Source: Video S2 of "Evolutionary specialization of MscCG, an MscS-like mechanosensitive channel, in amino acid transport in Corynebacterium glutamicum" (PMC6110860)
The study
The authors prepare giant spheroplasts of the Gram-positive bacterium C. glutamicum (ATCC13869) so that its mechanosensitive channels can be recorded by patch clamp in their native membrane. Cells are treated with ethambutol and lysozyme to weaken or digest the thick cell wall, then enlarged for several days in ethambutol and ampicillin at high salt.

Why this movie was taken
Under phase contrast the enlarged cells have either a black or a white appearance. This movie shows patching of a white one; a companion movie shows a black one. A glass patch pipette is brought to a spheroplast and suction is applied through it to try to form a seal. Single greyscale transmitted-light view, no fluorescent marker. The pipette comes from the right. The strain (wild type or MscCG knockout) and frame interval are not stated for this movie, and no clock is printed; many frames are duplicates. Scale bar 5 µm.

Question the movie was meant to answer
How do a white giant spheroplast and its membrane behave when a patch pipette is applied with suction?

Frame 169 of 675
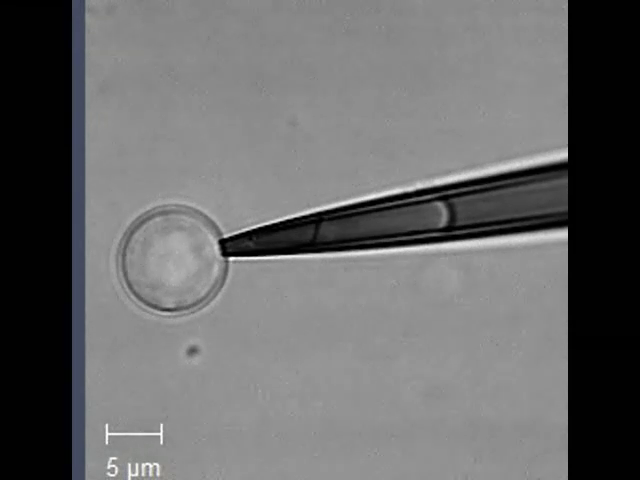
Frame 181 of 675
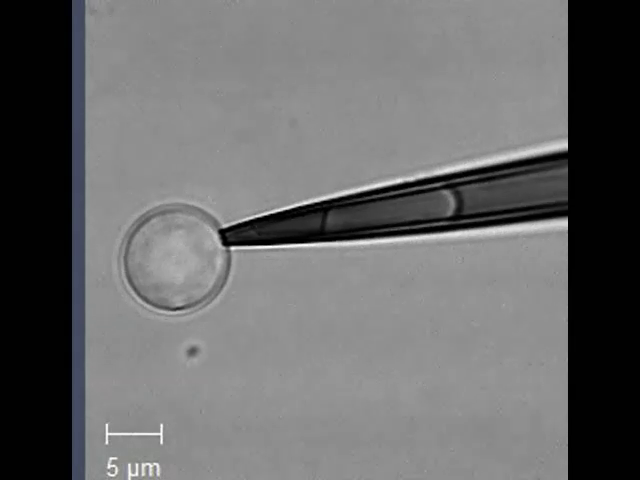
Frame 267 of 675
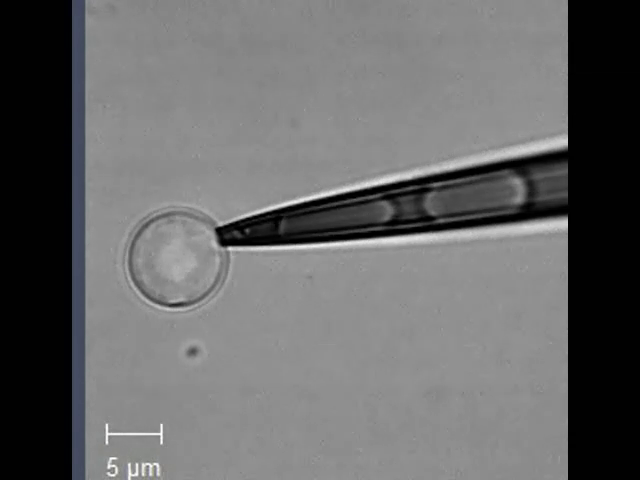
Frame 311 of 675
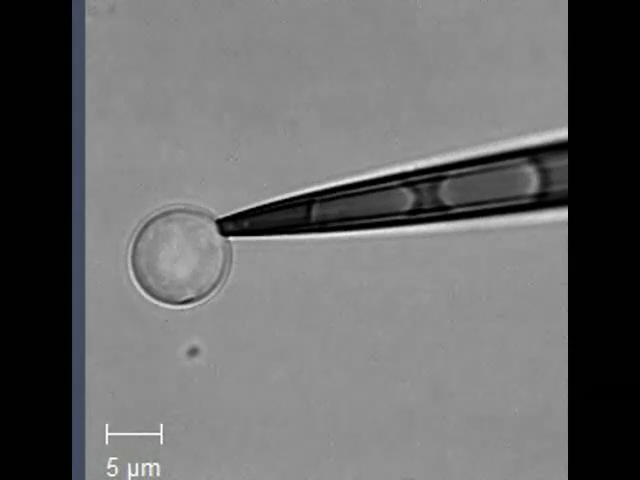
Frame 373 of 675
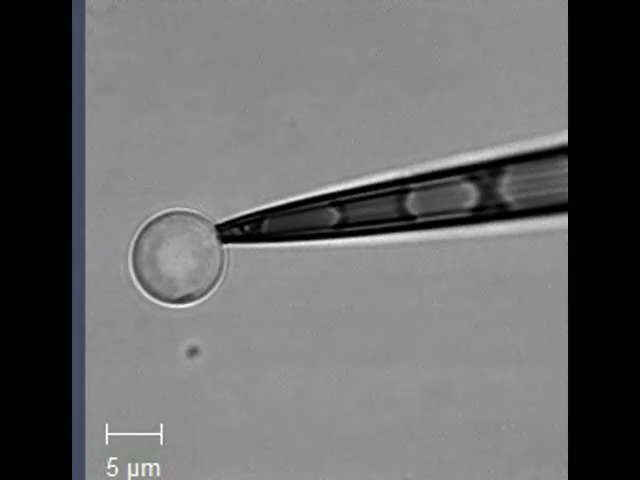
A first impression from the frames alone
The spheroplast is cut into about nine capped pieces at nearly the same place in the pipette, however small the body has become. Seen: after each surge a rear boundary forms 3-4 µm inside the mouth, often as an oblique streak on one wall, and leaves beaded material (frames 116-135, 251-267, 373-386, 424-431, 520-525, 578-583, 636-657). The site hardly moves while the body shrinks from about 10 to 4 µm, and the body stays round and closed. Inference: the pipette geometry probably sets the cut, not the cell size. In multiphase flow, a thread entering a widening channel from a narrow throat can snap off when outside fluid creeps back along the wall and forms a collar at the throat. The dark, lumen-like gaps behind the pieces suggest such a leak exists. A bilayer, unlike a liquid interface, must also undergo scission and reseal, so a snap-off analogue in a bacterial envelope would be unusual. Wall fragments lodged on the glass could instead cut or guide the neck, and hidden tethers are not excluded.

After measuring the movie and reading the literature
Aspirated bacterium is cut nine times near one spot
In one wall-weakened giant bacterium sucked into a glass pipette, a dark blister grew on one side of the glass about 3 micrometres inside the tip before each of nine cuts, while the cell outside shrank to less than half its width; leaking bath fluid is the likely but untested cause.

The tests that would establish the cause cannot be run: there is no dye, no pressure record, no second pipette and no second white cell. What follows is one cell.

A white Corynebacterium glutamicum spheroplast is consumed by a patch pipette in repeated bites. The source paper reports this in one line, "frequent vesiculation" on suction, to explain why white cells do not seal.

A kymograph along the pipette shows nine new rear boundaries between frames 123 and 627. Read by eye, they form 2.84 ± 0.23 µm behind the mouth while the body shrinks from about 9.0 to 3.5 µm, with no correlation (Spearman 0.12, n=9). An automated reading of the same cuts is less clean: 3.7 and 3.5 µm for the first two, then 2.6-2.9 µm for six more, one failing. That is a weak positive trend with size (about 0.64, n=8). The site stays within about 1 µm; strict independence of body size is not proved.

Before each cut a dark blister grows on the upper glass wall beside the tongue and then spans the lumen, in nine of nine by eye and seven of nine by an automated test. A bright bead often remains between tapered ends. In five of six intervals the widening gap gained more volume than the body lost, clearly in three, best 25.8 against 6.6 µm³ over frames 255-349, while the detached piece held 41-45 µm³. The first gap does not discriminate, and during surges the body lost up to 1.6 times what the tongue gained. I infer that most gap fluid comes past a leaky seal.

The sequence resembles snap-off, where a wetting layer swells in a throat and disconnects the other fluid. Two limits remain. The blister is one-sided, on a wall that carried a small feature before the first cut, so a defect could choose the site as well as the taper. And neighbouring pieces re-merge at least three times, leaving a dark ring at the wall: membrane fusion, or a neck that never fully closed. Scission and resealing are not established.

The black-cell movie shows one stable tongue and the two patch movies no cuts, but none is a matched test.

The vesiculation is in the paper; the site, blister, imbalance and re-merging were not found in the passages read or in ten searches. It is mainly a physical consequence of a poor seal, a new case of a known kind.

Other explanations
1. Fixed defect or debris on the upper wall starts the blister or guides the leak, about 40%, compatible with the leak: for, same wall in 9 of 9 and a feature there before the first cut; nothing here excludes it. 2. Incomplete scission with hidden tethers, about 45%, a modifier: for, beads between tapered ends and three re-merging events; conserved piece volume does not exclude a thin tether. 3. Spontaneous pearling, about 10%: for, beads and re-merging; against, cuts form one at a time near one site with growing gaps. 4. Body contents rather than bath fluid fill the gaps, about 15%: for, first gap and surge mismatch; against, three clear intervals. 5. Operator suction changes set the timing: pressure is unrecorded, so open; it does not by itself fix the site. 6. Focus or compression artefact: rejected, boundaries persist, travel and start before refocusing.

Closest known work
PMC6110860 (opened, source): same movie, 'frequent vesiculation'; no site or mechanism found. PMC5507864 (opened in passages) is the nearest for mechanism: brine layers in a narrow throat swell until oil disconnects; similar sequence, but liquid interfaces in rock and no membrane. PMC5123018 (opened in passages): Listeria L-form vesicles stay linked by membrane tubes (pearling), and cells are aspirated for isolation; growth-driven, no repeated pipette cutting in the passages read. PMC4761913 (search abstract only): droplet break-up location in expansion-contraction channels. Left as new: in this one cell, the near-fixed cut site, the one-sided blister before each cut, the volume imbalance and the re-merging. Ten searches of openly licensed titles and abstracts gave no membrane counterpart.

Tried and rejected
Tether recoil near frames 295 and 660: only 2-3 px bead shifts, comparable with registration jitter, so not claimed. Focus or frame duplication as the source: rejected. Strict size-independence: not kept, because the automated positions trend with size. Lumen width at each cut was not measured independently, and frame interval and pressure are unknown, so no capillary threshold was tested. Automated blister side failed at events 427 and 455. One script stopped after its volume table; the rest was rerun.

